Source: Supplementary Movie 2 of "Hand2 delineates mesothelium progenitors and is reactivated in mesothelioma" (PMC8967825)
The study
The authors use zebrafish reporter lines, lineage tracing, single-cell RNA sequencing and light sheet imaging to ask where in the lateral plate mesoderm (LPM) the mesothelium, the cell layer that lines body cavities and covers internal organs, comes from. They also examine mouse embryos and mesothelioma tumours.

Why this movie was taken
It is part of the long-term whole-embryo imaging of a live hand2:EGFP;drl:mCherry double-transgenic zebrafish embryo, with no mutation or knockdown of hand2. Greyscale is hand2:EGFP, a reporter of expression of the transcription factor gene hand2. Magenta is drl:mCherry, which labels the LPM early and is mainly in cardiovascular and blood lineages from 24 hpf. Single panel, lateral view, multidirectional light sheet microscopy (stitched images), 18 to 82 hours post-fertilization (hpf, clock at lower right). The methods give about 20 min between time points. Embryos were immobilised with α-bungarotoxin mRNA and kept free of pigment with PTU. No scale bar is seen in the frames checked.

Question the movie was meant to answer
Where are the hand2:EGFP-expressing cells over this period, and how does their distribution change relative to the drl:mCherry-labelled cells?

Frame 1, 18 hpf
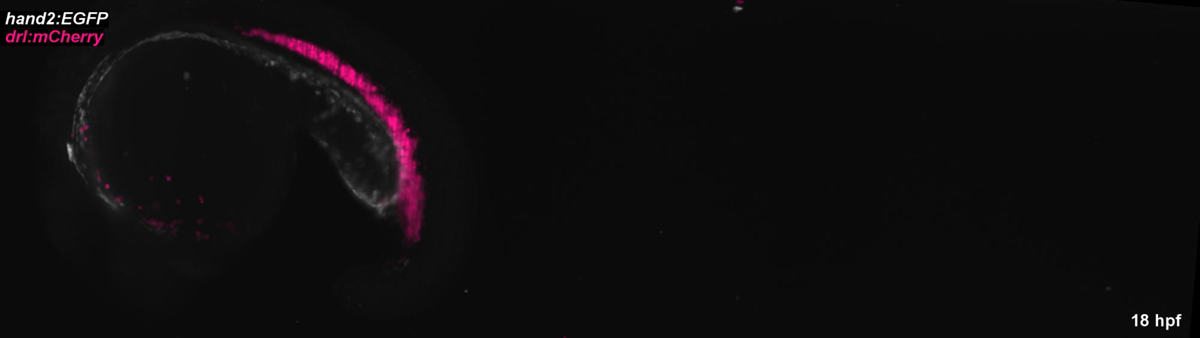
The lateral plate mesoderm (LPM) of this zebrafish embryo is already divided into populations with different reporter activity, while the body is still curled around the yolk. From other work, the LPM gives rise to heart, blood, vessels, kidney and fin mesenchyme, and its coelomic layers have been linked to body-cavity linings. Hand2, a bHLH transcription factor, acts in heart, fin and lateral mesoderm development. Because hand2 is unperturbed, the movie tests where hand2-expressing cells go, and whether they part from the drl-labelled cardiovascular and blood lineages; EGFP persistence could make labelling outlast transcription.

At 18 hpf, hand2:EGFP cells form a thin strip along the embryo–yolk boundary from the head region to the posterior trunk, and also outline the forming yolk extension, so some already lie against the yolk. A small brighter focus anteriorly is probably cardiac or pharyngeal mesoderm. drl:mCherry is strongest in a thick band dorsal to this strip in the posterior trunk and tail, fitting blood and vessel progenitors of the intermediate cell mass. The close-up shows separate drl:mCherry cells scattered over the anterior yolk, probably primitive macrophages from the anterior LPM. Most of the yolk ball lacks visible hand2:EGFP, a baseline for any later spread.

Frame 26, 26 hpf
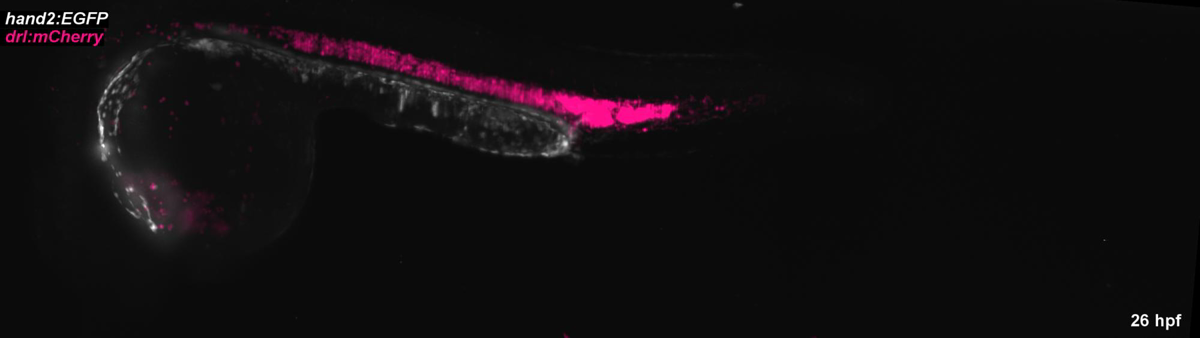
The body axis extends and straightens, carrying the two LPM populations with it while they stay apart. As the tail lifts off the yolk and the yolk extension elongates, hand2:EGFP cells keep to the yolk–body boundary and both faces of the extension. They now show as separate bright, thin profiles there, fitting a stretched, flattened sheet with rising reporter. Vertical streaks over the extension are probably cells distorted by yolk optics.

In front of the yolk, the anterior strip roughly doubles in width, mostly from about 23 hpf, as its outer and inner lines part and separate hand2:EGFP cells fill the space between. The inner edge moves onto the yolk surface, probably the start of a pericardial sheet, while the outer line is probably pharyngeal. A patch dorsal to the anterior yolk strengthens gradually from about 20 hpf, probably the pectoral fin field. Haze in both channels from about 20–22 hpf fits a heart tube, perhaps blurred by beating.

The drl:mCherry band becomes mottled in the trunk but brightens behind the yolk extension, probably blood cells collecting in the posterior blood island; flow itself is not resolved. Most of the yolk ball still lacks clear hand2:EGFP.

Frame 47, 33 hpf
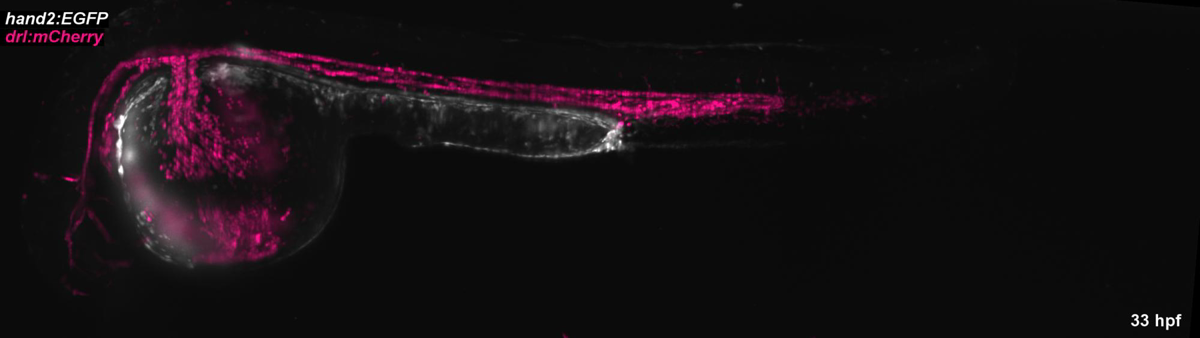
The embryo starts circulating blood, which separates the two populations further. drl:mCherry cells stay packed in the trunk until about 28 hpf, when the tail portion loosens into separate cells. By 30 hpf the band has largely emptied as labelled cells appear over the anterior yolk. They then form a stream descending from the trunk, fitting erythrocytes returning through the common cardinal veins to the heart. Parallel tracks in trunk and head fit perfused vessels, though drl can mark both endothelium and blood, and 20-min sampling cannot follow single cells. The haze beside the anterior yolk lengthens, probably the beating heart.

hand2:EGFP cells do not join this redistribution. They stay on the yolk extension, brightening at its caudal tip. Near the heart, the continuous lines break up into separate cells over the anterior yolk, suggesting a spreading, flattening layer, perhaps pericardial or yolk-covering mesothelial progenitors. Most of the yolk ball still lacks clear hand2:EGFP.

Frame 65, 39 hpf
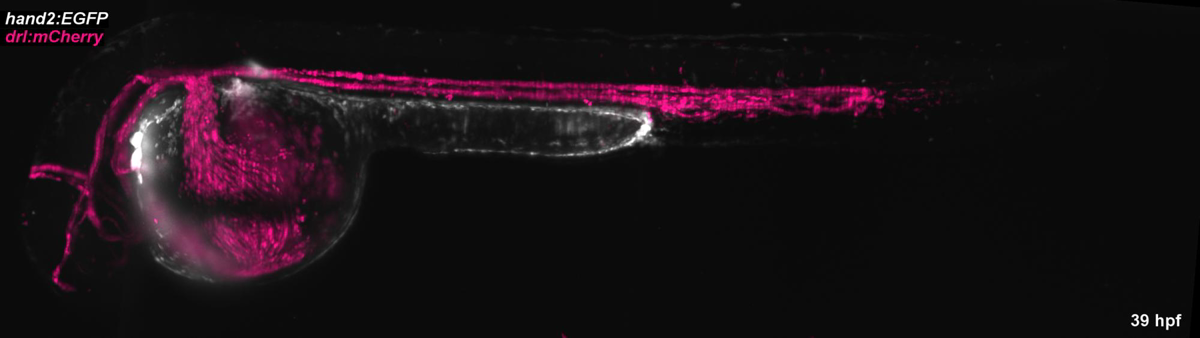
The embryo enlarges its blood circuit while most hand2:EGFP cells stay outside it. drl:mCherry cells pack the common cardinal stream over the yolk more densely and form increasingly aligned streaks, fitting heavier flow. Head vessels fill more completely, and the labelled tail loop extends beyond the yolk extension tip faster than that tip shifts, fitting caudal extension of perfusion. Small signals above the trunk vessels from about 37 hpf may be intersegmental vessels filling.

hand2:EGFP rises steadily in foci in front of the yolk throughout these hours. These are probably ventral pharyngeal arches; because hand2 is also expressed in arch neural crest, not all of this signal need be LPM-derived. The near fin signal becomes more compact, and a blurrier peak above the trunk brightens, probably the opposite fin bud seen through the body.

hand2:EGFP cells begin to reach the rest of the yolk. From about 35 hpf a fan of cells extends down from the trunk border where yolk ball meets extension, and by 39 hpf a fibrous haze hangs below the fin. Both fit an early spreading sheet of mesothelial progenitors, although reporter onset in place is possible. Separate cells also persist between the anterior line and the stream, possibly pericardial. Most of the yolk ball still lacks clear signal.

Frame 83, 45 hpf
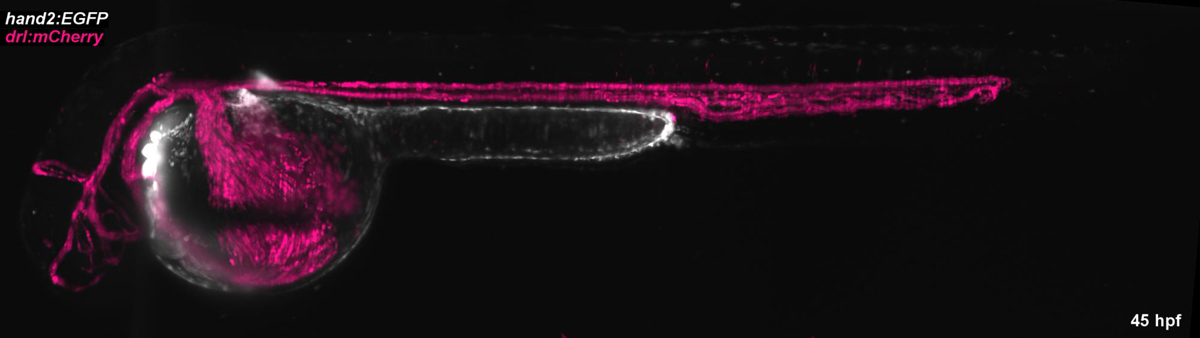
The embryo extends its blood circuit into the tail, while hand2:EGFP tissue spreads farther over the yolk. The drl:mCherry tail loop advances several times farther than the yolk extension tip. Its scattered leading cells give way to a continuous, tapered turn by 45 hpf, and its ventral side becomes a mesh, fitting remodelling of the caudal vein plexus. Finer loops fill in the head, and the yolk stream fans farther posteriorly; the unlabelled stripe across it is probably an imaging gap, as flow appears on both sides.

Beneath the fin bud, the hand2:EGFP haze strengthens into a fibrous veil reaching down over the yolk behind the stream. Behind it, separate cells now dot the dorsal posterior yolk, from below the trunk border to the corner with the extension, and roughly twice as many can be resolved as at 39 hpf. Veil and dots together probably form one flattening sheet of mesothelial progenitors, although out-of-focus fin mesenchyme could contribute to the veil. The separate anterior hand2:EGFP cells remain ahead of the stream without visibly crossing it. The yolk extension outline persists and becomes more continuous dorsally, fitting a maintained lining there.

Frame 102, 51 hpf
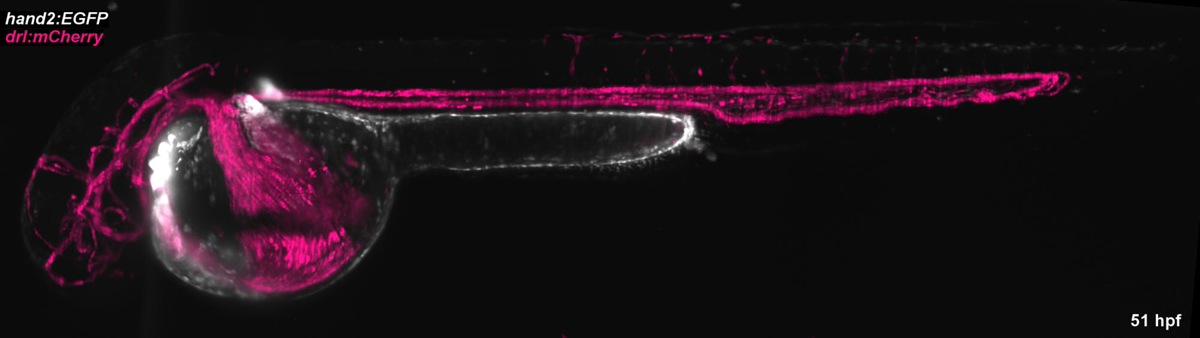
The embryo extends perfusion dorsally into the trunk. Sparse drl:mCherry tracks rise above the axial vessels and join short longitudinal stretches from about 47 hpf, fitting intersegmental vessels and the dorsal anastomotic vessel taking up blood cells patchily. The tail loop advances farther, and head branches multiply. Over the yolk, the stream's posterior haze thins and a dark gap opens behind its upper part, probably as the common cardinal vein narrows.

hand2:EGFP tissue stays outside this circuit. The separate cells behind the fin become brighter and clearer, though not much more numerous, and more signal appears on the anteroventral yolk below the heart. The first fits the mesothelial-progenitor sheet maturing its reporter signal, the second probably an enlarging pericardial sheet. The veil beneath the fin persists with a sharper front edge, as expected at the margin of a sheet, but a fin contribution remains possible. The anterior cells look more dispersed, still ahead of the stream.

The arch foci enlarge, while both reporters overlap in the heart region. A fine hand2:EGFP fringe strengthens under the caudal yolk extension, probably mesenchyme entering the preanal fin fold; in other work this mesenchyme is LPM-derived and hand2:EGFP-positive [PMC10266977].

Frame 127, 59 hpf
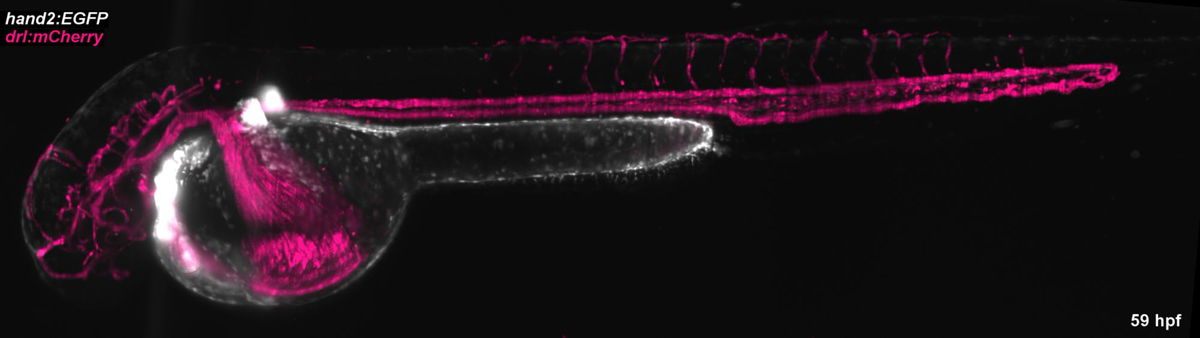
The embryo extends perfusion through its trunk vessels as hand2:EGFP cells become visible over more of the yolk. drl:mCherry fills a few intersegmental vessels above the yolk extension by 54 hpf, then more caudal ones, until about a dozen stand in series with partial dorsal links by 59 hpf. The patchy order fits connections gaining flow one by one. Over the yolk, the cardinal stream narrows and its scattered posterior cells thin out, supporting common cardinal vein regression.

The dark gap behind the stream closes, and the veil beneath the fin resolves into separate hand2:EGFP cells near the receding flow. With more spots over the posterior yolk and the flank of the yolk extension, this favours a flattened mesothelial-progenitor layer over fin blur alone, although accumulating EGFP could also reveal cells already there.

Arch signal intensifies, and the fringe beneath the extension lengthens, fitting fin-fold mesenchyme. Both fin-region peaks brighten, fitting growth of the near bud and of the blurrier, opposite one.

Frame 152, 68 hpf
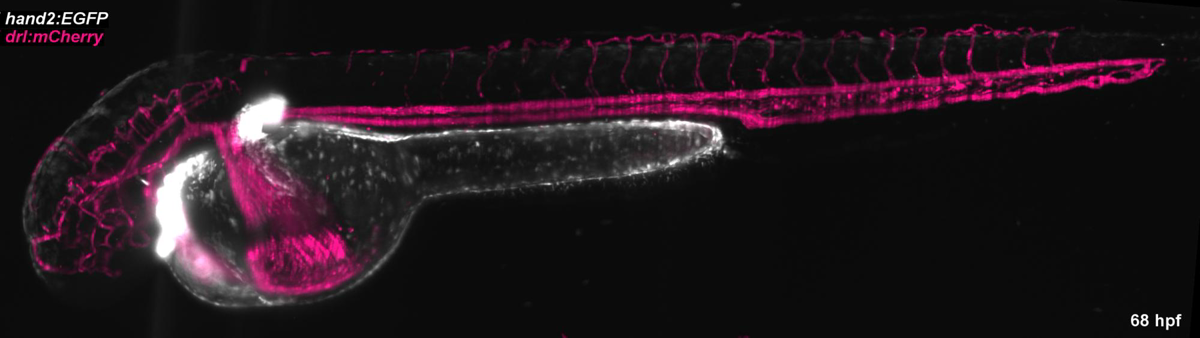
The embryo narrows its yolk circulation further while the hand2:EGFP covering of the yolk fills in. Over the yolk, the upper cardinal stream loses its fanned posterior part and about a quarter to a third of its width, further supporting common cardinal vein regression. Behind it, about one and a half times as many separate hand2:EGFP cells can be resolved as at 59 hpf, reaching lower on the yolk. This fits continued spread of a thin mesothelial-progenitor layer, though brightening of cells already there could add to the count.

At the stream's rear edge, the veil draws into fine strands aligned with it. This fits mesothelial progenitors or fibroblast-like cells stretching beside the vein, though overlap in projection does not show they join its wall.

The hand2:EGFP border between the trunk vessels and the yolk extension also brightens, while the ventral border does not, and a hazy patch strengthens behind the fin from about 65 hpf. Both lie near the gut and are perhaps visceral mesoderm; enteric neurons could contribute.

drl:mCherry fills intersegmental vessels farther toward head and tail, with longer dorsal links. The fin peaks enlarge and merge in this view, the double-labelled heart region becomes broader and rounder, and the arch mass extends ventrally from about 65 hpf, probably jaw outgrowth.

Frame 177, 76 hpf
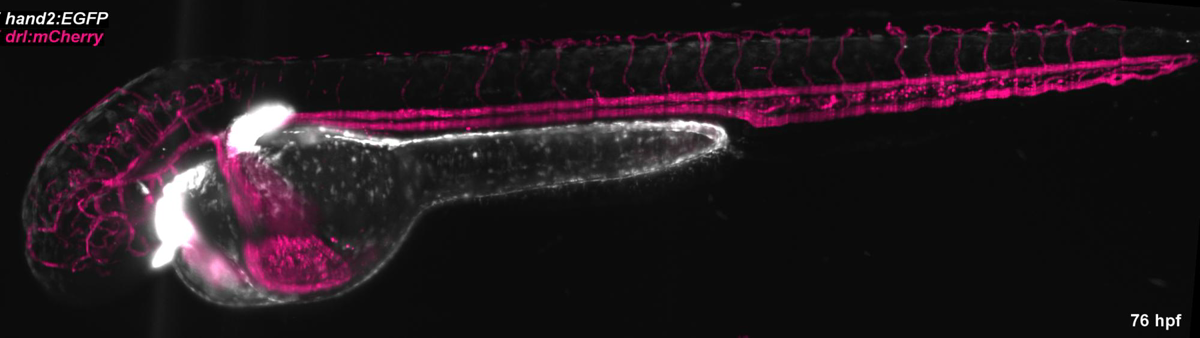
The embryo continues to narrow its yolk circulation while the hand2:EGFP layer on the yolk is mostly maintained, filling in only a little. In the upper stream, drl:mCherry becomes concentrated in a strip along the front edge and dims behind it, progressively over these hours, and the rear margin of the lower stream edges forward, fitting continued common cardinal vein regression. A few hand2:EGFP cells become clearer behind that margin.

Across the dimmed part, the long hand2:EGFP strands break into shorter, mottled profiles. This weakens the idea of cells simply stretched along the vein and fits a flat layer of cells rearranging over or under it as it retracts; projection cannot settle which. Elsewhere, spaced cells persist over the yolk and extension. Ahead of the stream, a thin hand2:EGFP line sharpens between it and the heart, probably the pericardial wall facing the yolk.

The dorsal hand2:EGFP border of the yolk extension brightens by almost half, ahead of the flank and ventral border, perhaps as visceral mesoderm or peritoneum thickens beside the gut. The patch behind the fin persists as a compact focus, compatible with this. The jaw projection lengthens, the perfused tail loop advances caudally and finer head vessels fill, while intersegmental filling remains patchy.

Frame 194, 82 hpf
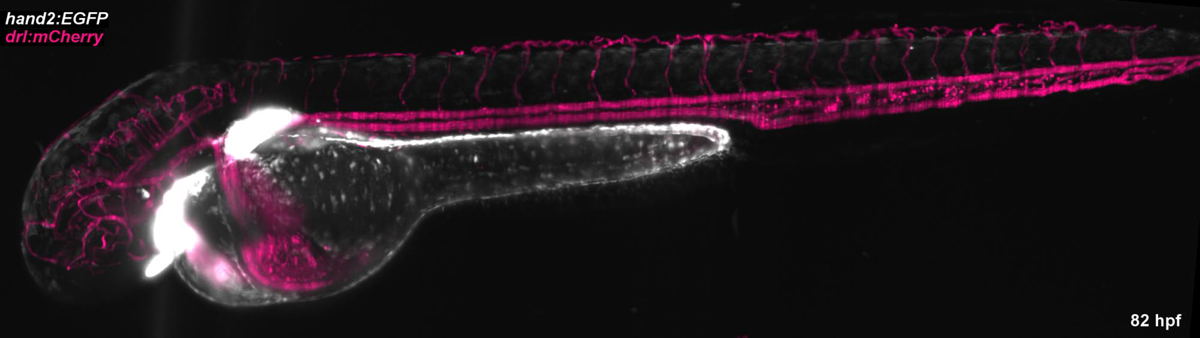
The embryo is still pruning its yolk circulation, and the hand2:EGFP layer stays in place as blood withdraws. In the upper stream, drl:mCherry remains concentrated along the front edge. The lower part also dims, and its rear margin pulls forward faster from about 79 hpf, leaving about a quarter less brightly labelled area than at 76 hpf. Trunk vessels keep their signal, so a general loss of labelled blood cells would not explain this alone, further supporting common cardinal vein regression.

Across the faded region, hand2:EGFP cells persist as small, mottled profiles continuous with the spaced cells behind. They do not leave with the blood, which favours a separate, flat yolk covering over vessel-wall cells. The yolk extension tapers caudally while its hand2:EGFP outline stays continuous, probably the lining conforming as yolk is consumed. Its dorsal border keeps brightening until it matches the caudal tip, compatible with visceral mesoderm or peritoneum beside the gut.

More intersegmental vessels fill in the anterior and mid trunk, making the series more regular, and the jaw projection keeps lengthening.

By 82 hpf, hand2:EGFP marks fin, arches, heart region and yolk covering, while drl:mCherry mainly marks the circulation. This distribution fits a mesothelial contribution, but without lineage tracing the movie cannot prove these cells' origin or fate.

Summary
The zebrafish lateral plate mesoderm builds both a circulation and the tissues around it, and the two reporters increasingly part company. At 18 hpf, hand2:EGFP cells form a thin strip along the yolk boundary and outline the yolk extension, ventral to a drl:mCherry band that fits blood and vessel progenitors. From 28 to 33 hpf the band loosens and labelled cells stream over the yolk, fitting the onset of circulation. Tail vessels lengthen by 45 hpf, intersegmental vessels fill patchily from about 47 hpf, and the cardinal stream over the yolk narrows from about 51 hpf.

hand2:EGFP tissue stays largely outside this circuit. Cells spread onto the anterior yolk from about 23 hpf, probably as pericardium. Behind the blood stream, a fan of cells at the corner with the extension and a veil below the fin appear at about 35–39 hpf; cells dot the dorsal posterior yolk by 45 hpf and cover much of the yolk by 59–68 hpf. They probably include mesothelial progenitors, and they remain as blood withdraws by 82 hpf. The dorsal border of the extension more than doubles in signal after 51 hpf, perhaps visceral mesoderm or peritoneum. Pharyngeal arch and fin signals brighten strongly, while both reporters overlap at the heart.

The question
The movie answers the question clearly for tissue-scale distribution, but only partly for cell movement and identity. hand2:EGFP changes from a strip beside the drl:mCherry band (18 hpf) to an outline of the yolk extension with anterior cells (33 hpf), then to cells spreading over the anterior and dorsal posterior yolk (39–45 hpf), and finally to fin, arches, heart region and a scattered yolk covering (51–82 hpf). drl:mCherry redistributes into vessels and blood. The populations remain largely separate, although they overlap at the heart and in projection across the yolk stream. Spread, local reporter onset and accumulating EGFP cannot be fully distinguished. The distribution fits a mesothelial contribution, but the movie does not prove origin or fate, and internal organs are not resolved.

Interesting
First, hand2:EGFP cells remain where the yolk blood stream retreats (68–82 hpf). The covering may be independent of the vein, or may help shape its regression. I am fairly confident of the persistence, but unsure of any role. Optical sections with an endothelial reporter, then local ablation of these cells, would test this.

Second, the caudal tip of the yolk extension is brighter than its lateral flanks from 33 to 82 hpf, although by 82 hpf the dorsal border is about as bright. The tip could mark a hand2-high domain, perhaps near the cloaca, or simply crowded or edge-on cells. I am moderately sure of the pattern and unsure of its cause. Nuclear counts, hand2 in situ hybridisation and a pronephric marker would separate these.

Third, intersegmental vessels fill patchily, with middle trunk and tail segments often ahead of anterior ones (51–68 hpf). Lumen or connection timing may differ between segments, but sparse labelled blood could mimic this. My confidence is moderate; an endothelial reporter with microangiography and fast imaging would tell.

